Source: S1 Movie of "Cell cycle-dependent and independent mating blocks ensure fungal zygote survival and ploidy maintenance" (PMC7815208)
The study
The authors film the fission yeast Schizosaccharomyces pombe through its sexual life cycle. Without nitrogen, haploid gametes of two mating types pair and fuse into zygotes. The authors test what Mei3 and Mei2, two proteins of the meiotic signaling cascade (Mei3 inhibits the kinase Pat1, which inhibits Mei2), do in zygotes.

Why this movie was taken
It is part of the basic description of the mutants. Three labelled panels, left to right: mei3Δ, mei2Δ and the double mutant mei3Δ mei2Δ; no wild-type panel is seen in the frames examined. All are transmitted-light DIC, with no fluorescent marker. Cells were nitrogen-starved and mounted on agarose pads without nitrogen. The printed clock runs from 00:00 to 24:00 h:min over 145 frames, so about 10 min per frame. Scale bar 5 µm. Yellow and red arrowheads, where they appear, were added by the authors to point out events.

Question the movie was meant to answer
How do cells of each genotype behave before and after partners fuse, in shape, growth and fate, and do the three genotypes differ?

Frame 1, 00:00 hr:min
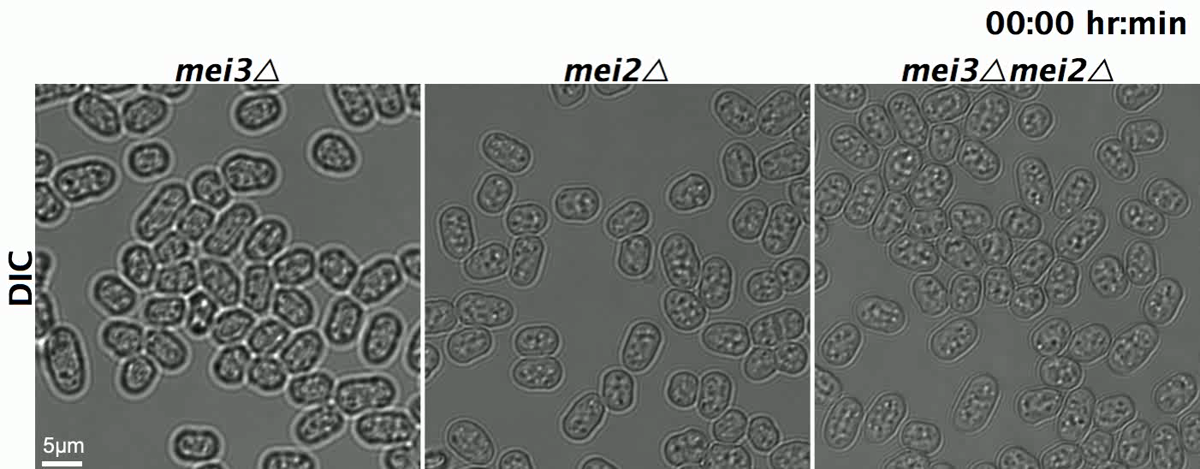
Starved fission yeast haploids stop dividing to proliferate and turn to sex. Without nitrogen, cells arrest in G1 and switch on mating genes through Ste11; P and M gametes then exchange pheromones, grow toward each other, digest the walls between them and fuse. From other work, fusion brings together mating-type factors from both parents, which induces Mei3. Mei3 inhibits the kinase Pat1, freeing the RNA-binding protein Mei2 to drive meiosis and, normally, four spores. Each mutant breaks this chain: without Mei3, Pat1 should keep restraining Mei2; without Mei2, the effector itself is missing. Since Mei3 acts mainly after fusion, gametes should mate fairly normally, and differences should appear in zygotes: whether they stop growing, refuse further partners, or take another fate. The double mutant tests whether Mei3 has any role that does not go through Mei2.

At time zero all three populations look like starved, unfused gametes. Most cells are short, stubby rods with rounded ends and granular cytoplasm, as expected when starvation-induced divisions leave small cells. Many touch neighbours, so potential partners are within reach, but I see no clear mating projections, fused pairs or spores. The heavier outlines in mei3Δ probably reflect focus rather than thicker walls.

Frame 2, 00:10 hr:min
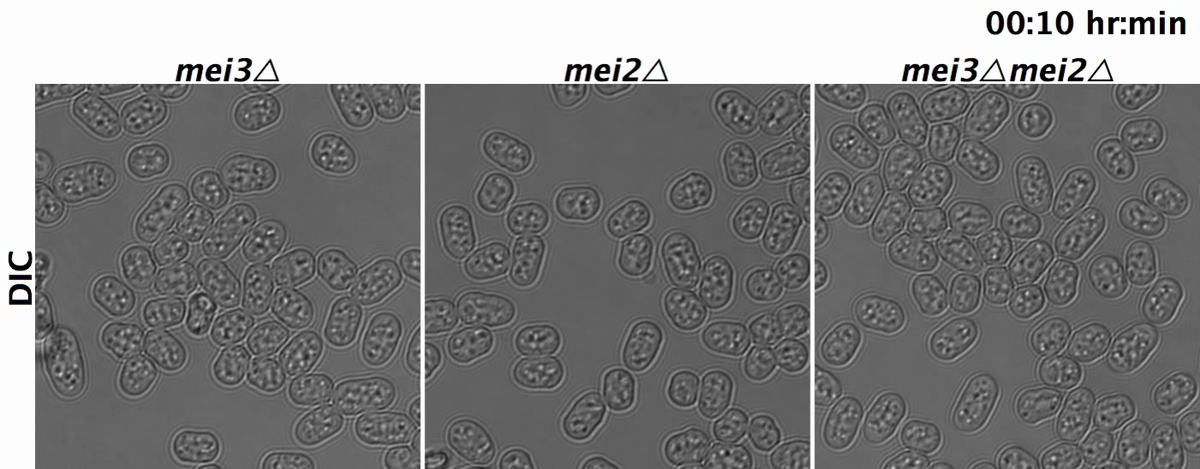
The gametes of all three genotypes are still in the pre-mating phase: over these ten minutes no cell visibly extends a projection, fuses or divides, and neighbours keep the same contacts. That fits the biology, because starved cells need time to build up Ste11-driven mating proteins, exchange pheromone and settle on a partner before they remodel their walls, and growth on a starvation pad is slow.

The mei3Δ cells now show the same thin outlines and granular cytoplasm as the other two strains, so the earlier heavy borders were indeed focus and the three populations start out looking alike. The granules are probably mostly lipid droplets and vacuoles, which starved cells accumulate, though DIC cannot identify them. One small cell within the mei3Δ cluster stays darker and more contrasted than its neighbours in both frames; it may be unhealthy or dying, and a single cell says nothing about the genotype.

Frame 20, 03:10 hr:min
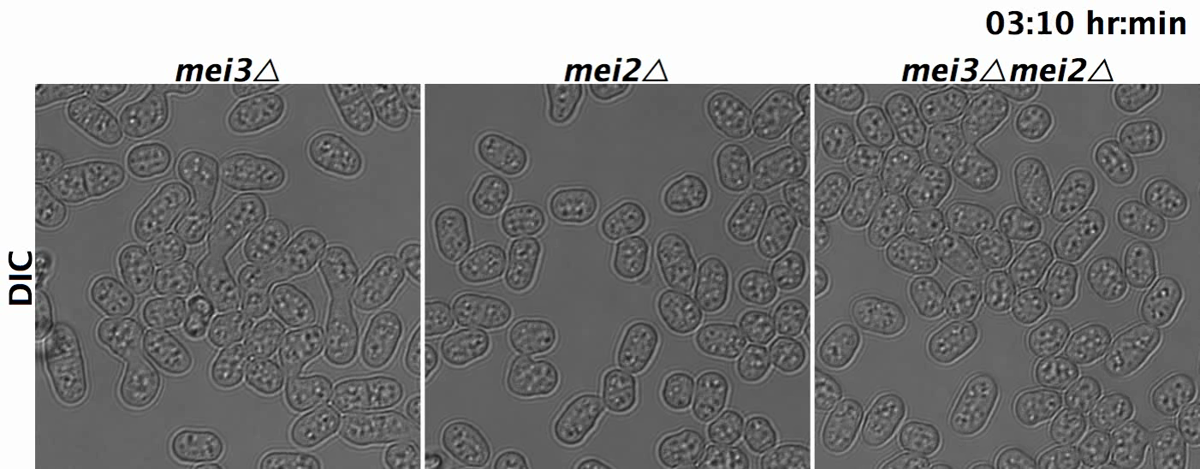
Gametes are now mating, and at least some appear to have fused. In mei3Δ, one central pair begins tapering toward each other by 01:10 and shares a smooth-sided neck by 01:40. Other pairs follow over the next hour or so, so partners commit asynchronously. Each cell probably focuses growth at the pheromone-facing site, where actin-driven secretion first builds the projection and then delivers the wall-digesting enzymes. The necks hold few granules, suggesting newly grown cell ends, while the old cell bodies keep most of theirs. DIC cannot time cytoplasmic mixing, so a continuous outline makes fusion likely without proving it.

The double mutant has at least one similarly joined pair near the top of its cluster. In mei2Δ, one side-by-side pair now bridges at one end, but most cells have barely changed. So neither Mei3 nor Mei2 seems strictly required for courtship. The faster start in mei3Δ may reflect crowding or partner availability in one field. No spores are visible, and it is too early to judge zygote fate.

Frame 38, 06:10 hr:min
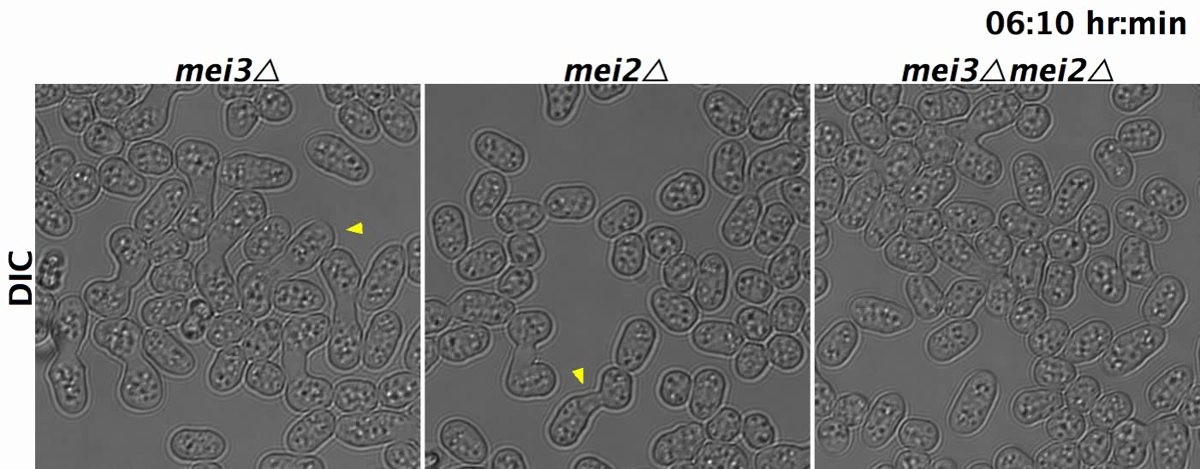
Zygotes lacking Mei3 already grow again after joining. One mei3Δ zygote, whose lobes have shared a neck since about 03:50, rounds out a thin, granule-poor cap at the free end of one lobe, arrowed from 04:50. Probably secretion has restarted at an old cell end, where Mei2-driven meiosis would normally have replaced mating behaviour; the advance is well under 1 µm, so this is slow, broad growth rather than a pointed projection.

Mating now clearly reaches mei2Δ, so Mei2 is not needed for gametes to join. In the pair that had begun to bridge at one end, the contact widens from about 03:40 into a granule-poor neck, and by about 04:40 the outline looks continuous. A second pair, arrowed from 05:50, gains a similar neck.

Not every cell had finished dividing, which corrects my early picture of a fully arrested population: one elongated mei2Δ cell splits into two small cells by 04:10. Starved cells commonly make such a last division before arresting in G1.

In the double mutant, the neck of the top pair gains a granule-poor bump from about 04:30, beside a third cell. This may be regrowth or a further mating attempt. No spores are visible.

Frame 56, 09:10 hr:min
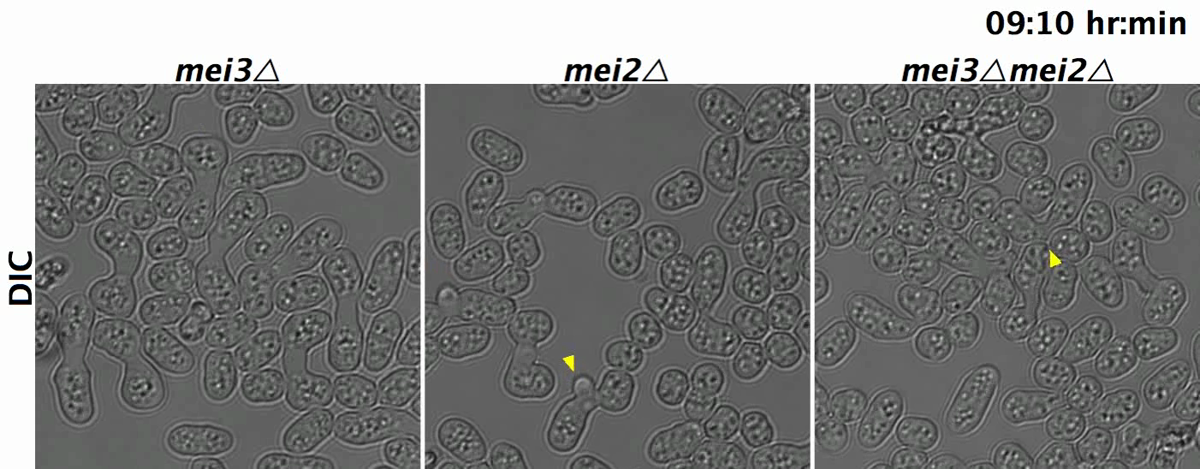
Zygotes of all three genotypes are growing again instead of settling into meiosis, most clearly in mei2Δ. The arrowed mei2Δ pair puts out a smooth, granule-free bulge from its neck by about 07:00. A second pair, at the field's edge, does the same, and a third starts a small bump at its junction by about 08:50. The bulges persist for up to two hours without the cell collapsing, so local wall growth fits better than lysis. Probably the growth machinery is still active, or is reactivated, after fusion, as if the zygote were still mating; Mei2 would normally help shut this down.

In mei3Δ, the growth is broader and slower: the capped lobe end advances by roughly 1 µm between 04:30 and 08:50, and a second zygote is arrowed at a similar end from 07:30.

Two joined double-mutant pairs abruptly collapse. One near the lower edge changes in both lobes between 07:40 and 07:50. The top pair's neck turns coarse together with the third cell beside it between 09:00 and 09:10, so that cell had probably fused with it, or tried to. Wall digestion at a site with no properly aligned partner could cause such lysis. Another double-mutant cell is arrowed, but crowding hides any outgrowth. No spores are visible.

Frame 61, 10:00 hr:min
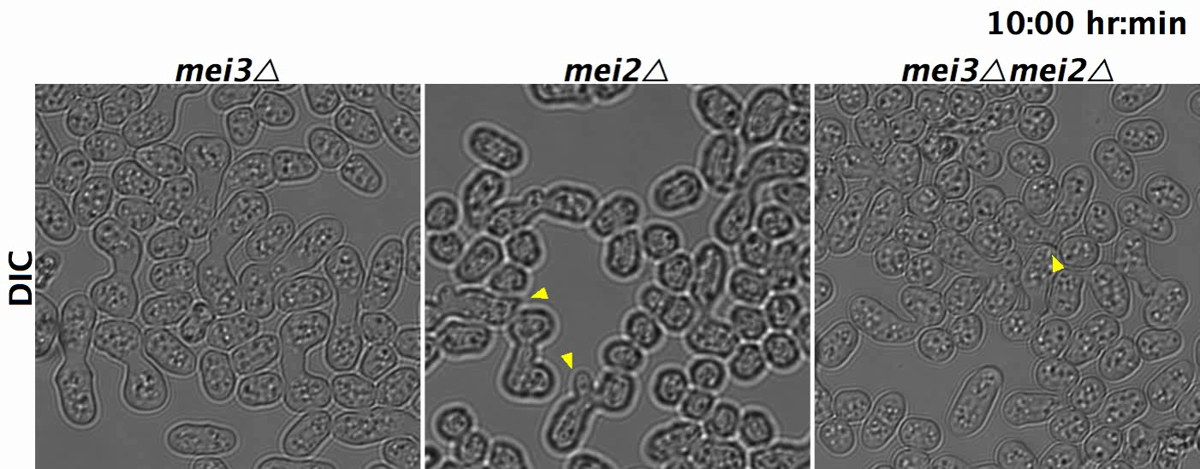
Mei2-deficient zygotes keep extending new wall, and the growth now looks polarised. The knob on the neck of the arrowed mei2Δ zygote lengthens from round to a short, smooth finger over 50 minutes. That steady extension over one small area favours tip growth, probably fed by actin-directed secretion, over passive swelling. The edge zygote, which already has a bulge, is now also arrowed at its opposite end, where a slight granule-poor cap may mark a second growth site. If so, growth is not confined to the old fusion site. DIC cannot tell whether these tips are seeking another mate. Thicker mei2Δ outlines at 10:00 are a focus change.

Zygotes in mei3Δ largely hold their shape, and the double-mutant site remains too crowded to measure. No spores are visible.

Some apparently unfused mei2Δ cells and an elongated mei3Δ cell split in two, so starvation-induced divisions are still finishing alongside mating.

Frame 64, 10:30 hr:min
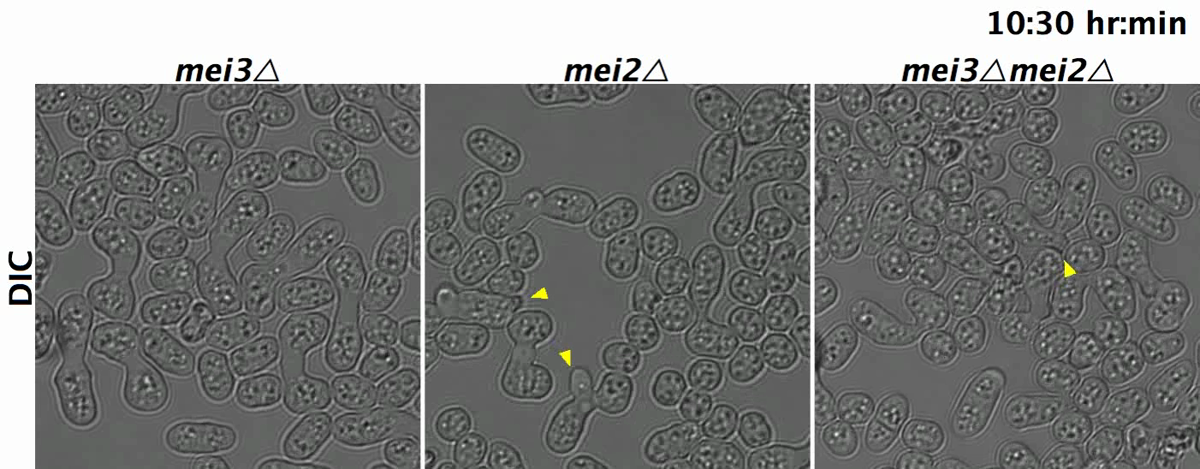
The mei2Δ outgrowths remain live extensions of the zygote, sharing its cytoplasm, but they lengthen very little in this half hour. The arrowed finger looks broader than at 10:00 mainly because focus improves; between the sharp views at 10:10 and 10:30 its length barely changes. A granule lies inside it by 10:30, another sits near its base, and no septum closes it off, so organelles can probably move from the old cell bodies into the new tip. The smooth, intact wall again argues against lysis.

The bump at the third zygote's junction stays small and round and also holds granules, while the dumbbell-shaped zygote between the arrowed pairs shows no outgrowth. Regrowth thus differs in timing among zygotes of one genotype.

Mei3Δ zygotes are essentially unchanged. In the double mutant, a cell next to the arrowed site collapses between 10:20 and 10:30: its granular body and the granule-poor extension joined to it turn coarse together, so they shared one cytoplasm. It was probably a zygote that lost wall integrity, although crowding hides any second lobe. No spores are visible.

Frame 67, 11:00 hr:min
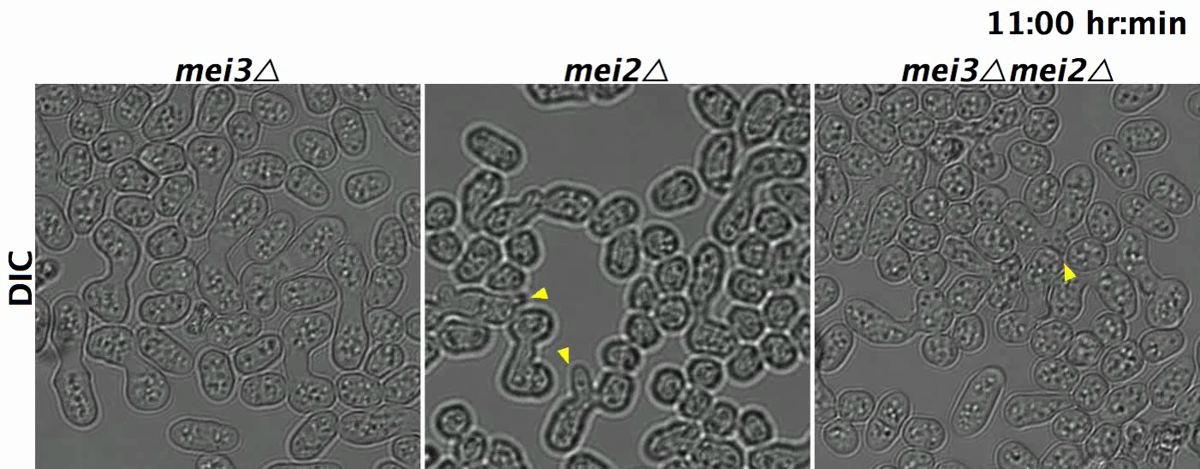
The established zygotes change little in this half hour, while mating goes on in the double mutant: a long, tapered cell that was only touching a rounder partner at 10:30 shares a narrow, granule-poor neck with it by 11:00, so late pairs still remodel their walls and probably fuse.

The mei2Δ finger stays attached and intact, its tip barely beyond its 10:30 position. It looks slimmer, and all mei2Δ outlines heavier, only because that field loses focus from 10:40, which also hides the granules and any new septum. The bump at the third zygote's junction and the dumbbell-shaped zygote keep their forms. A slow tip could mean that wall synthesis is limited by starved reserves, or that polarity has weakened without a nearby partner; DIC cannot separate these.

The mei3Δ zygotes in the lower cluster also hold their shape, while cells higher in the field shift and turn, probably as loose neighbours settle rather than through growth or mating. The double-mutant site arrowed earlier shows no resolvable outgrowth; the coarse remnant beside it persists, as expected of a dead cell. With no spores visible in any genotype, I still cannot distinguish a stable arrest from slow regrowth.

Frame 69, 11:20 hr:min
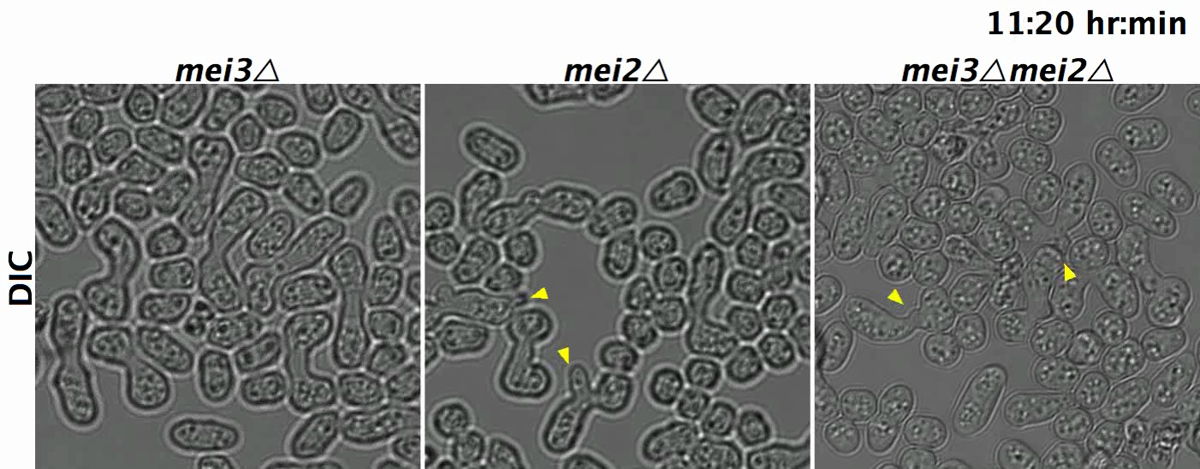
Mating and its aftermath are still unfolding in the double mutant, while established zygotes elsewhere barely change over these 20 minutes. A second double-mutant site is now arrowed, where a long, tapered cell meets a rounder partner through a narrow, granule-poor neck. Given how earlier arrowheads were used, it probably marks new growth at the fusion site, but the neck was already there at 11:00. Any bump is too slight to separate from the partner's shoulder, and DIC cannot confirm cytoplasmic continuity. If it is regrowth, losing Mei3 as well as Mei2 does not prevent it, as expected if Mei3 works mainly through Mei2.

The mei2Δ finger remains attached and intact without clear extension, supporting slow or stalled tip growth. Mei3Δ zygotes keep their necks and overall shapes; their suddenly heavy outlines are defocus, not wall thickening, and loose neighbours merely shift. No spores are visible in any genotype.

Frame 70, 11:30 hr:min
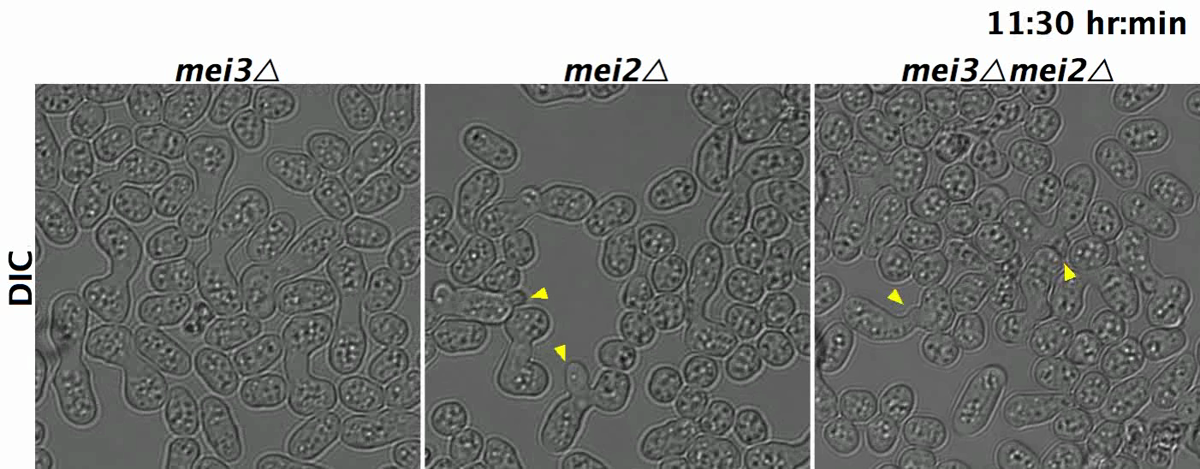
A zygote lacking Mei2 appears to be building a septum. Where focus returns at 11:30, a faint line crosses one end of the granule-poor neck of a curved mei2Δ zygote on the far side of the field, joined since about 07:10; none was apparent at 10:30. A line appearing hours after joining favours a new septum over leftover mating wall, so this zygote may be dividing instead of entering meiosis.

Several mei3Δ zygotes remain as two granule-filled bodies joined by a smooth, granule-poor neck, with no visible septum across it and no spore walls inside. About ten hours after the first pair joined, they thus look intact but undifferentiated, as expected if Pat1 still restrains Mei2. The clear middle is probably partly newly built cell end; the fused or paired nuclei may also sit there, but DIC without a nuclear marker cannot show that. Loose, unfused neighbours above them simply move and regroup.

The mei2Δ finger is again clearly a smooth, rounded extension with a granule inside. The edge zygote's arrowed end now bears a distinct protrusion about 2 µm long, so that cap is a real second growth site. Neither arrowed double-mutant site visibly grows. One dark, shrunken mei3Δ cell persists, probably dead.

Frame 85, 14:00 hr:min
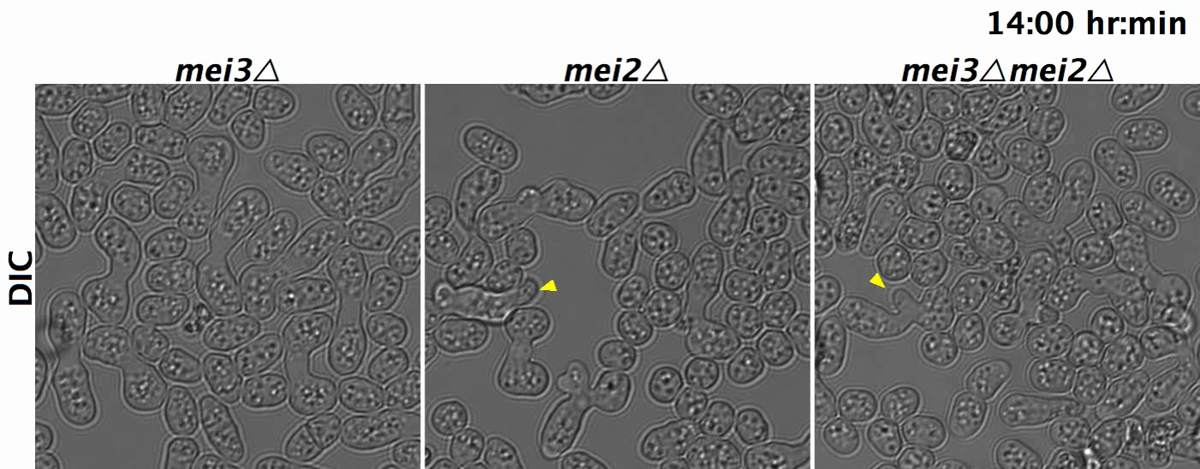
A mei2Δ zygote divides. The curved zygote's septum is clear by 12:10, and by 12:20 a cleft separates one lobe while the granule-poor neck rounds up on the other. As in ordinary fission, glucanases probably digest the septum's middle and turgor bulges the freed ends.

The double-mutant zygote makes a new projection after fusion, so losing both proteins still permits zygote growth. At its arrowed neck, the slight shoulder of 11:30 rises into a bump by 12:40, then a granule-poor finger by 13:10, which curves into a hook by 14:00. Such narrow extension fits polarised secretion, much like a gamete's mating projection.

Other mei2Δ zygotes grow too: the edge zygote's second protrusion lengthens from about 2 µm to 3–4 µm, and the first finger broadens and gains a side lobe.

A double-mutant zygote with a broad, clear neck turns coarse throughout between 13:10 and 13:20, probably lysing. A cell at the lower edge also collapses near 13:00. Beside the earlier remnant, the first arrowed double-mutant zygote starts a small outgrowth from its neck by 13:40.

Most mei3Δ zygotes hold their shape, and another pair gains a neck by about 12:20. No spores are visible.

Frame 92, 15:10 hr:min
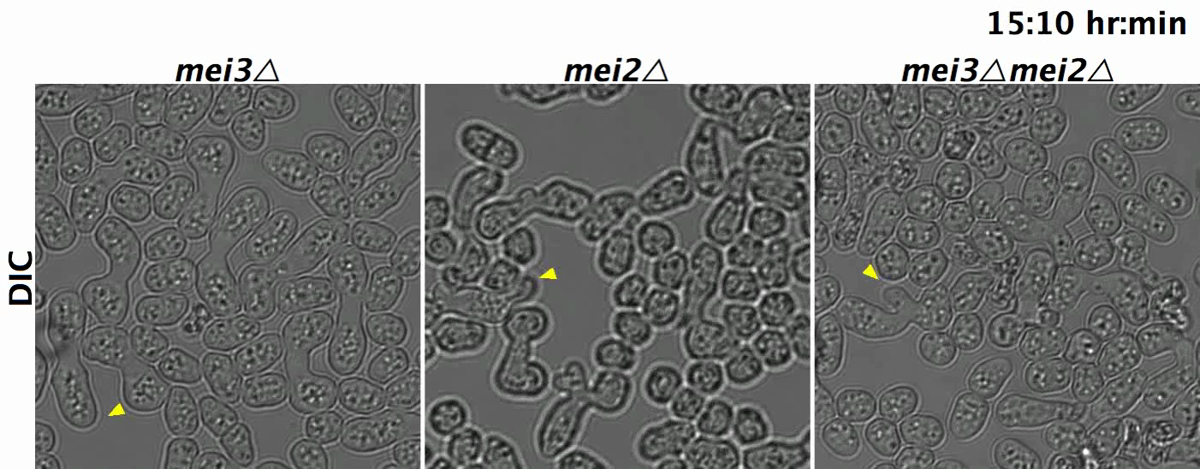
Zygotes lacking Mei2, alone or with Mei3, keep their growth sites active, but growth can end in death. A two-lobed double-mutant zygote near the field's edge carries a bright-edged swelling on its outer lobe, which enlarges until 14:30. By 14:40 that lobe has collapsed into coarse remnants, and by 14:50 the lobe across the neck has shrunk too. Loss of both lobes fits one shared cytoplasm losing turgor, and the burst beginning at the growing lobe suggests that wall was weakened or digested there, though DIC cannot show the cause.

The double-mutant hook lengthens slightly and curls further while staying narrow and smooth, as expected if polarised secretion persists at a tip whose direction drifts. The mei2Δ finger's side lobe recurs in every sharp view, so it is real and probably marks a second or redirected growth site. The edge zygote's second finger bends around its neighbour. The thick mei2Δ outlines at 15:10 are defocus.

A mei3Δ zygote is newly arrowed from 14:20 at the far end of one lobe, away from its neck. Any growth there is too slight to measure in this interval, but it hints that regrowth may use an old cell end in this genotype. No spores are visible.

